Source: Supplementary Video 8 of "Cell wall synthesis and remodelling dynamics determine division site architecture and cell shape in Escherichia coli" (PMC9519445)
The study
The authors use cryo-electron tomography and live fluorescence microscopy to study the division site of E. coli, comparing wild type with mutants in septal cell wall synthesis or processing (ftsN-∆SPOR, ∆envC, ftsL*).

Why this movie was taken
To follow MreB, a cytoskeletal element of the cell elongation machinery (Rod complex), in constricting cells. Left: MreB-sw-mNeonGreen (green, SIM-TIRF time-lapse) over Pal-mCherry (magenta, one 3D-SIM slice) and a brightfield reference; these two reference images are single snapshots, so only MreB is time-resolved. Pal is an outer membrane lipoprotein that accumulates at division sites: two separate foci mark an early site, a continuous line across the cell a late one. Right: TrackMate tracking results over the Pal image. Live cells on an agarose pad at room temperature, one frame every 3 s for 3 min (clock 0 to 180 s), played at 12 fps. The first frame is labelled wt and the last ∆envC; the file length suggests several strains shown in turn, but the full order is not certain. Scale bar 1 µm.

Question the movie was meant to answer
Where and how do MreB filaments move in dividing cells, relative to the division site, and does this differ between strains?

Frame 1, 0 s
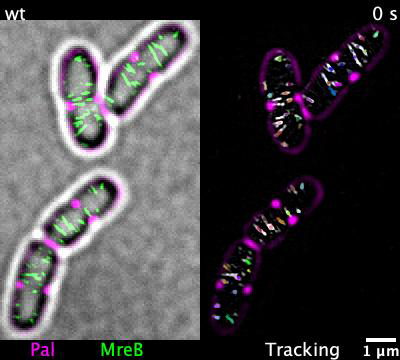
Wild-type E. coli is here both elongating and dividing, two ways of building cell wall that must share the same envelope. MreB, a bacterial actin homologue, forms short filaments on the inner face of the cytoplasmic membrane. In rod-shaped bacteria these align around the circumference and move as the Rod complex (RodA and PBP2 with their partners) inserts peptidoglycan, so moving filaments are a proxy for active elongation. At midcell, FtsZ and the divisome with FtsW and FtsI make septal wall instead, while Pal, tethering outer membrane to peptidoglycan, gathers as the envelope constricts.

The movie asks whether MreB works up to, across or away from that site, and whether septal mutants change this. All four cells have paired Pal foci at midcell, marking early constrictions. The lower two also share a continuous Pal line, so these sisters have probably all but finished one division while starting the next. MreB lies as short, mostly transverse filaments along the cylinders, with few at the poles. In the upper left cell they crowd on both sides of the constriction and between its Pal foci, so early division has not excluded MreB. TIRF samples only the surface facing the coverslip, and one frame cannot show movement.

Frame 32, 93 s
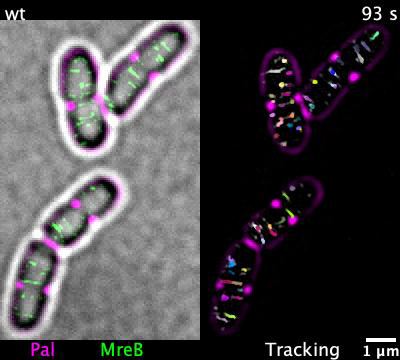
Rod complexes are probably driving MreB around the cell circumference, at early constrictions as well as along the cylinders. Drawn tracks run some 20 s ahead of and behind each filament, so times here are read from MreB itself. Near the outer pole of the upper left cell, a filament waits at one side until about 54 s, then moves off across the cell at about 12 nm/s, covering some 0.4 µm by 93 s. Reported wild-type MreB speeds are about 11 to 14 nm/s (PMC7719821).

Two constrictions are crossed. In the lowest cell, a filament leaves one Pal focus by about 45 s, almost level with the pair, and has covered most of the gap by 93 s (about 9 nm/s), with a second following from the same side. In the upper right cell, another leaves one focus at about 42 s and reaches the opposite one by about 80 s (about 15 nm/s). Filaments between the upper left cell's foci mostly shift by only 0.2 to 0.3 µm. Early divisome activity therefore does not bar MreB, and elongation and septal synthesis may overlap here. Nothing crosses the older septum between the sisters.

Visible MreB falls to roughly half in most cells, through turnover, departure from the TIRF surface or bleaching, so this need not mean that elongation is slowing.

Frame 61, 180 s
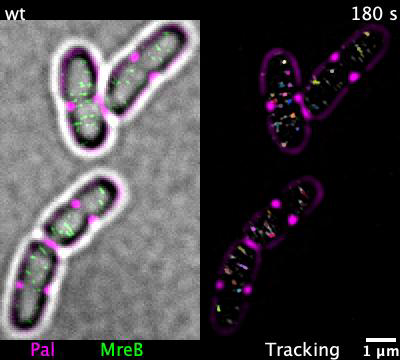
MreB keeps circling both cylinders and early constrictions, but filaments switch between moving and waiting. In the upper right cell, a filament crosses between the Pal foci from about 99 to 147 s (about 13 nm/s), opposite to the earlier crossing there. It may be a new filament or the first one reversing, so a wild-type constriction imposes no fixed direction. In the lowest cell, filaments level with the Pal foci slow down and stay until about 165 s, before fading.

Elsewhere in that cell, an outer-half filament that had waited at one side crosses about 0.45 µm between 90 and 135 s and then stalls, dim, at the other side. In the half beside the older septum, a filament advances only about 0.3 µm from 105 to 168 s, near 5 nm/s, about half the usual speed. PBP2, the Rod complex transpeptidase, also shows both moving and immobile states in other work (PMC7089770). Another faint filament lies about 0.35 µm from the Pal line without crossing it, so Rod complexes probably work close to the nearly finished septum.

The upper left cell keeps mostly short, slow filaments around and between its foci. The upper right cell loses nearly all bright filaments by 150 s, while the others keep about a third or more, so turnover or lost TIRF contact probably adds to bleaching.

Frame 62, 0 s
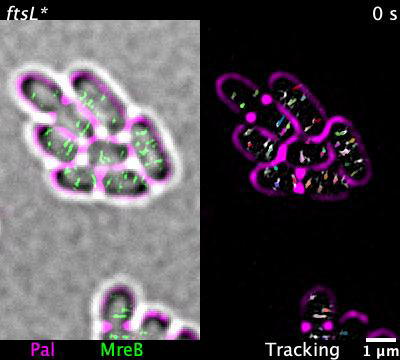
This is now a different strain, so nothing here continues from the wild-type cells. In other work, ftsL* is a superfission allele whose altered FtsL pushes FtsW and FtsI toward their active state, so septal synthesis starts readily and cells divide short. These cells fit that: several are about 1.3 to 2 µm long, against roughly 3 µm or more for the wild-type cells.

Rod complexes nonetheless seem present, because MreB still forms short, mostly transverse filaments along the cylinders. In the upper left cell, with paired Pal foci at a clear constriction, few filaments lie between the foci and most sit toward the far end of one half. In the lowest pair, whose Pal foci have nearly met, a filament lies right beside the septum. MreB is therefore not barred from these sites, though it may be sparser at some. Pal between touching neighbours partly reflects adjoining envelopes, not only septa, and movement cannot be judged yet.

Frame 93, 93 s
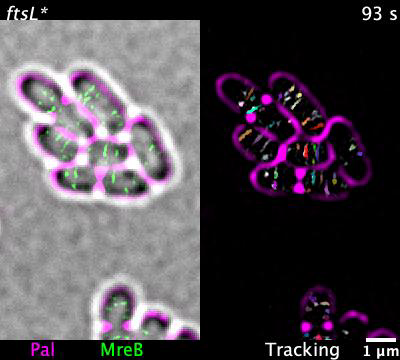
MreB now travels around the circumference at a constriction, so in ftsL* early division does not exclude moving filaments. In the upper left cell, a filament emerges beside one Pal focus at about 48 s, moves along the constriction at about 12 nm/s, and reaches the opposite focus by about 90 s. That matches the wild-type crossings. The near absence of filaments there at 0 s was therefore only momentary. Rod complexes probably still insert wall at this site, although movement alone cannot show synthesis.

In the short central cell, one filament crosses the width from about 45 to 90 s (about 12 nm/s) and a neighbour sets off in the same direction near 84 s, so elongation machinery remains active even in a very short cell. In the lowest pair, filaments lie beside the nearly closed septum, roughly parallel to it, and none crosses it.

The rightmost cell loses about three quarters of its visible MreB between about 24 and 72 s. The left middle cell dips too but has partly recovered by 93 s, and other neighbours hold or gain. Uniform bleaching is thus unlikely to explain the loss; disassembly, movement out of view, or lost contact with the TIRF field could.

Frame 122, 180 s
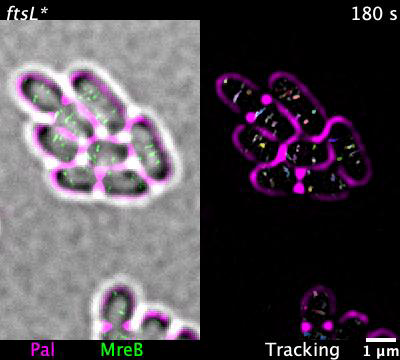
Rod complexes keep supplying the ftsL* constriction with moving MreB. In the upper left cell, the first filament disappears at the Pal focus it had reached by about 100 s, as expected if it rotated onto the cell's side, although disassembly could also end it. A second filament emerges beside the opposite focus at about 140 s, advances about 0.45 µm along the constriction between 147 and 180 s (about 13 nm/s), and is nearing the same destination when the recording ends. Crossing here is therefore repeated, and in the same direction, so the elongation machinery probably continues to work during early division. In the short central cell, a further filament crosses the width from about 114 to 165 s (about 10 nm/s), again in the direction of its predecessors.

The rightmost cell regains about a third of its starting MreB signal; one filament travels about 0.5 µm across its width between 126 and 165 s. Its earlier loss was thus partly reversed, suggesting turnover or rotation out of view rather than lasting shutdown.

Beside the nearly closed lowest septum, filaments stay on their own sides, again with no crossing. The lowest pair dims to about a third by 180 s, which bleaching could contribute to. Because Pal is a single snapshot, progress of constriction cannot be judged.

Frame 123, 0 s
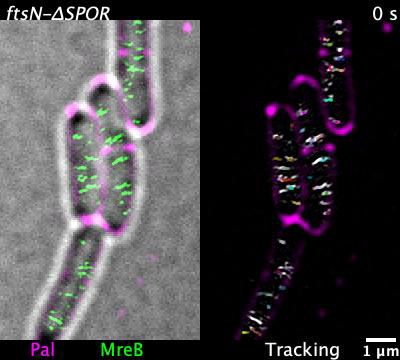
This is a third strain, so these cells do not continue from ftsL*. In other work, the SPOR domain of FtsN binds septal glycan strands stripped of their stem peptides by amidases, helping concentrate FtsN where it promotes septal synthesis. Without it, division is expected to be slower while elongation continues. These cells fit that: the two fully visible ones are about 3.7 and 5 µm long, and two others run at least 4 µm out of view.

MreB forms many transverse filaments along the cylinders and few at the poles, so Rod complexes are probably abundant. In the central cell, paired Pal foci mark an early, shallow constriction; filaments flank it closely on both sides, with little between the foci. As ftsL* showed, such a gap may be momentary. Filaments also lie close to the paired foci in the uppermost cell. The Pal band where the left and lowest cells meet could be a late septum or touching poles. Movement cannot be judged yet.

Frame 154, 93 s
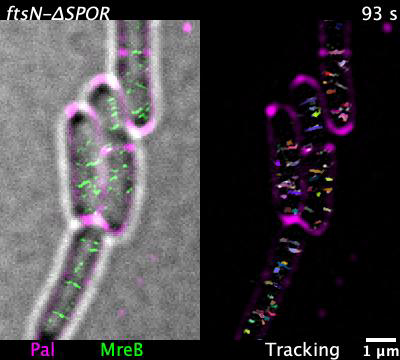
Rod complexes remain active in ftsN-∆SPOR, probably moving MreB around the circumference both along the cylinders and through early division sites. In the central cell, the gap between the Pal foci seen at 0 s is soon filled: a filament leaves one focus at about 36 s and crosses to the other by about 75 s, near 16 nm/s. Losing the SPOR domain therefore does not close this site to moving filaments. Meanwhile, filaments crowding the adjoining flank, only about 0.2 µm away, move the opposite way between about 40 and 75 s and vanish at the side, as expected for rotation out of view. Neighbouring Rod complexes thus seem to choose direction independently.

Near the pole of the uppermost cell, another filament crosses about 0.5 µm between 24 and 57 s (about 15 nm/s) and is lost at the far side. At that cell's paired Pal foci, a filament sets off from one focus at about 78 s and is roughly halfway across by 93 s (about 13 nm/s).

These speeds resemble the earlier ones. By 93 s the central cell keeps less than half of its visible MreB, so bleaching or turnover is thinning the signal, but occupancy of the constrictions depends on when filaments pass rather than on a fixed barrier.

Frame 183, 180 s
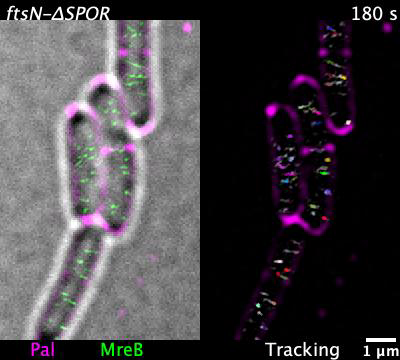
MreB passes through the central ftsN-∆SPOR constriction again, in the same direction as the earlier crossing. A short filament at one Pal focus at 93 s moves off along the constriction, covering about 0.35 µm by 123 s (about 13 nm/s), and the signal nears the opposite focus by about 150 s before dwindling. Signal then spans much of the gap, so more than one filament may be present. Its loss fits rotation out of view, although disassembly or bleaching could also end it.

At the uppermost cell's Pal foci, the filament that was halfway at 93 s reaches the far focus by about 115 s. Another follows in the same direction from about 115 to 138 s (about 16 nm/s), after which the site is empty while filaments nearby continue. About half a micrometre away in the same cell, filaments also keep moving transversely. Rod complexes thus probably visit early division sites repeatedly but intermittently, as in wild type and ftsL*, even where septal synthesis is expected to be impaired. MreB dims in the central cell by 180 s, but filaments that remain visible were still moving at ordinary speeds, so this does not establish slower elongation.

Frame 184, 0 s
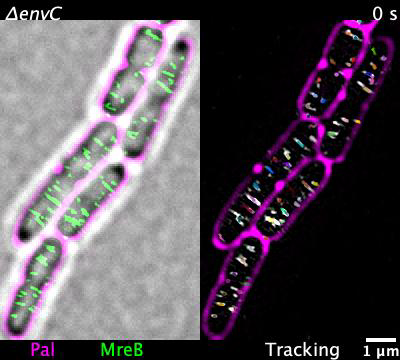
This is the fourth strain, ΔenvC, so these cells do not continue from ftsN-∆SPOR. In other work, EnvC activates the amidases AmiA and AmiB, which split septal peptidoglycan so that daughters can part. Without it, cells tend to stay linked in chains, and fewer of the stripped glycans that FtsN's SPOR domain binds should form. The end-to-end arrangement fits poor separation, though ordinary microcolony growth could also produce it.

MreB still forms short, mostly transverse filaments along the cylinders, so Rod complexes probably assemble normally. Paired Pal foci mark constrictions that are not yet closed. In the long central cell (nearly 5 µm), small MreB spots lie between the foci, with longer filaments close by in the lower half. Filaments are scarce at the constrictions of the two upper cells, but earlier strains showed that such gaps can be momentary. Whether MreB crosses these sites, and at what speed, cannot be judged yet.

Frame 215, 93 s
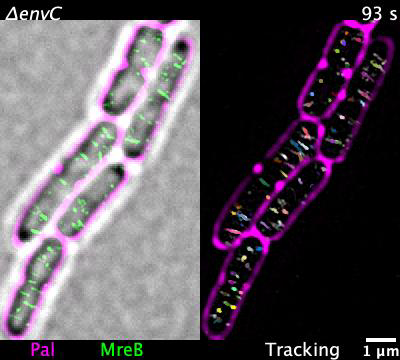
Losing EnvC does not keep moving MreB out of early division sites: Rod complexes probably still carry filaments around the circumference there. In the right-hand upper cell, a filament emerges beside one Pal focus at about 24 s, follows the constriction, and reaches the opposite focus by about 87 s. That is about 0.6 µm at 10 nm/s, within the range of the other strains. The gap there at 0 s was therefore momentary.

In the long central cell, a filament flanking the constriction within about 0.2 µm crosses the cell between 6 and 54 s (about 10 nm/s). On the other flank, about 0.25 µm away, a filament enters from the opposite side at about 45 s and is halfway across by 93 s, moving the other way at the same speed. About 0.5 µm from the constriction in that same half, a third moves in the first direction from 21 to 69 s. Neighbouring Rod complexes thus appear to move independently.

The left-hand upper cell shows no crossing. It keeps mostly small spots that shift by no more than about 0.15 µm in a minute or more, perhaps filaments not engaged in synthesis. Thinning elsewhere could include bleaching.

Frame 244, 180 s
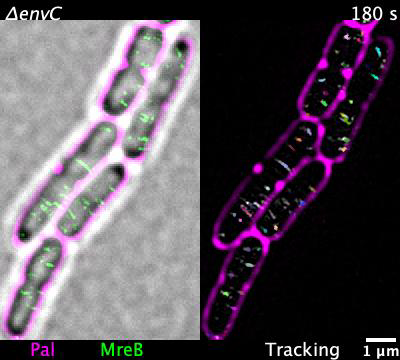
Moving MreB continues to visit the ΔenvC envelope, but where it works within each cell keeps changing. In the long central cell, filaments crowd the upper half until about 150 s and have largely gone by 180 s, while the lower half gains new filaments from about 150 s. Bleaching cannot explain that gain; local turnover and filaments rotating into view probably do. Beside the constriction, the filament that was halfway across at 93 s reaches the side by about 111 s. From about 117 s, another, or the same one reversing, crosses back until 147 s (about 13 nm/s). On the other flank, a filament about 0.5 µm from the constriction advances about 0.4 µm from 129 to 165 s (about 11 nm/s) and is still visible at 180 s.

In the right-hand upper cell, the constriction holds only a weak, stationary spot after its crossing filament leaves by about 93 s, so that was an intermittent visit. Farther up, MreB moves about 0.4 µm across the width between about 120 and 170 s. The left-hand upper cell still shows mostly stationary spots and no crossing.

Blocked septal splitting thus does not visibly bar Rod complexes from early constrictions, as in the other strains, though these few cells cannot exclude modest differences.

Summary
In *E. coli*, MreB filaments on the inner face of the cytoplasmic membrane travel around the circumference, known from other work to be driven by Rod complexes inserting wall, while the divisome builds the septum at Pal-marked sites. Four separate 180 s recordings show filaments crossing early constrictions in every strain. In wild type, one crossed at 42–80 s and another came back at 99–147 s in one cell, while in a second cell a crossing began at 45 s and was almost complete by about 100 s. In *ftsL\, one ran from 48 to 90 s and a second, from about 140 s, was unfinished at 180 s. In *ftsN-∆SPOR*, one site was crossed at 36–75 and about 96–150 s, another at 78–115 and 115–138 s. In ΔenvC, one ran from 24 to 87 s. Crossings advanced at roughly 9 to 16 nm/s. Filaments also waited, restarted, and vanished at the cell side, probably through rotation out of the TIRF field or turnover; bleaching also contributed to thinning.

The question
The movie answers where and how MreB moves fairly clearly, but compares strains only partly. Filaments move mainly around the circumference, along the cylinder, flanking constrictions and through early ones, but are scarce at poles. They visit early sites intermittently, so a gap in one frame means little. At the late septa in wild type and *ftsL\, filaments lay alongside and none crossed. No obvious strain difference emerged, but few cells and rough speeds could hide modest ones. Drawn tracks extend some 20 s before and after each filament, so timing must be read from MreB. Pal snapshots cannot time constriction, and movement does not prove wall insertion.

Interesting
Direction appears to be chosen filament by filament. Successive crossings agreed at the *ftsL\ and *ftsN-∆SPOR* sites but opposed each other at one wild-type site, and neighbours only about 0.2 to 0.4 µm apart moved oppositely beside *ftsN-∆SPOR* and ΔenvC constrictions. The opposed motions are fairly certain; whether a filament itself reversed in wild type is not. Score directions of neighbouring and successive filaments in many cells against random expectation.

The rightmost *ftsL\ cell lost about three quarters of its visible MreB between 24 and 72 s and regained some after 120 s; another *ftsL\ cell dipped and recovered sooner. Rod complex assembly might fluctuate between cells, though focus or contact changes could mimic this. The cause is uncertain; image MreB with a uniform membrane marker.

Several wild-type filaments waited at one side before crossing, and one ΔenvC cell held mostly stationary spots. These might be MreB not coupled to synthesis; the waiting is clear, the cause is a guess. Track RodA or PBP2 alongside MreB, and test whether mecillinam, which inhibits PBP2, makes moving filaments resemble these spots.

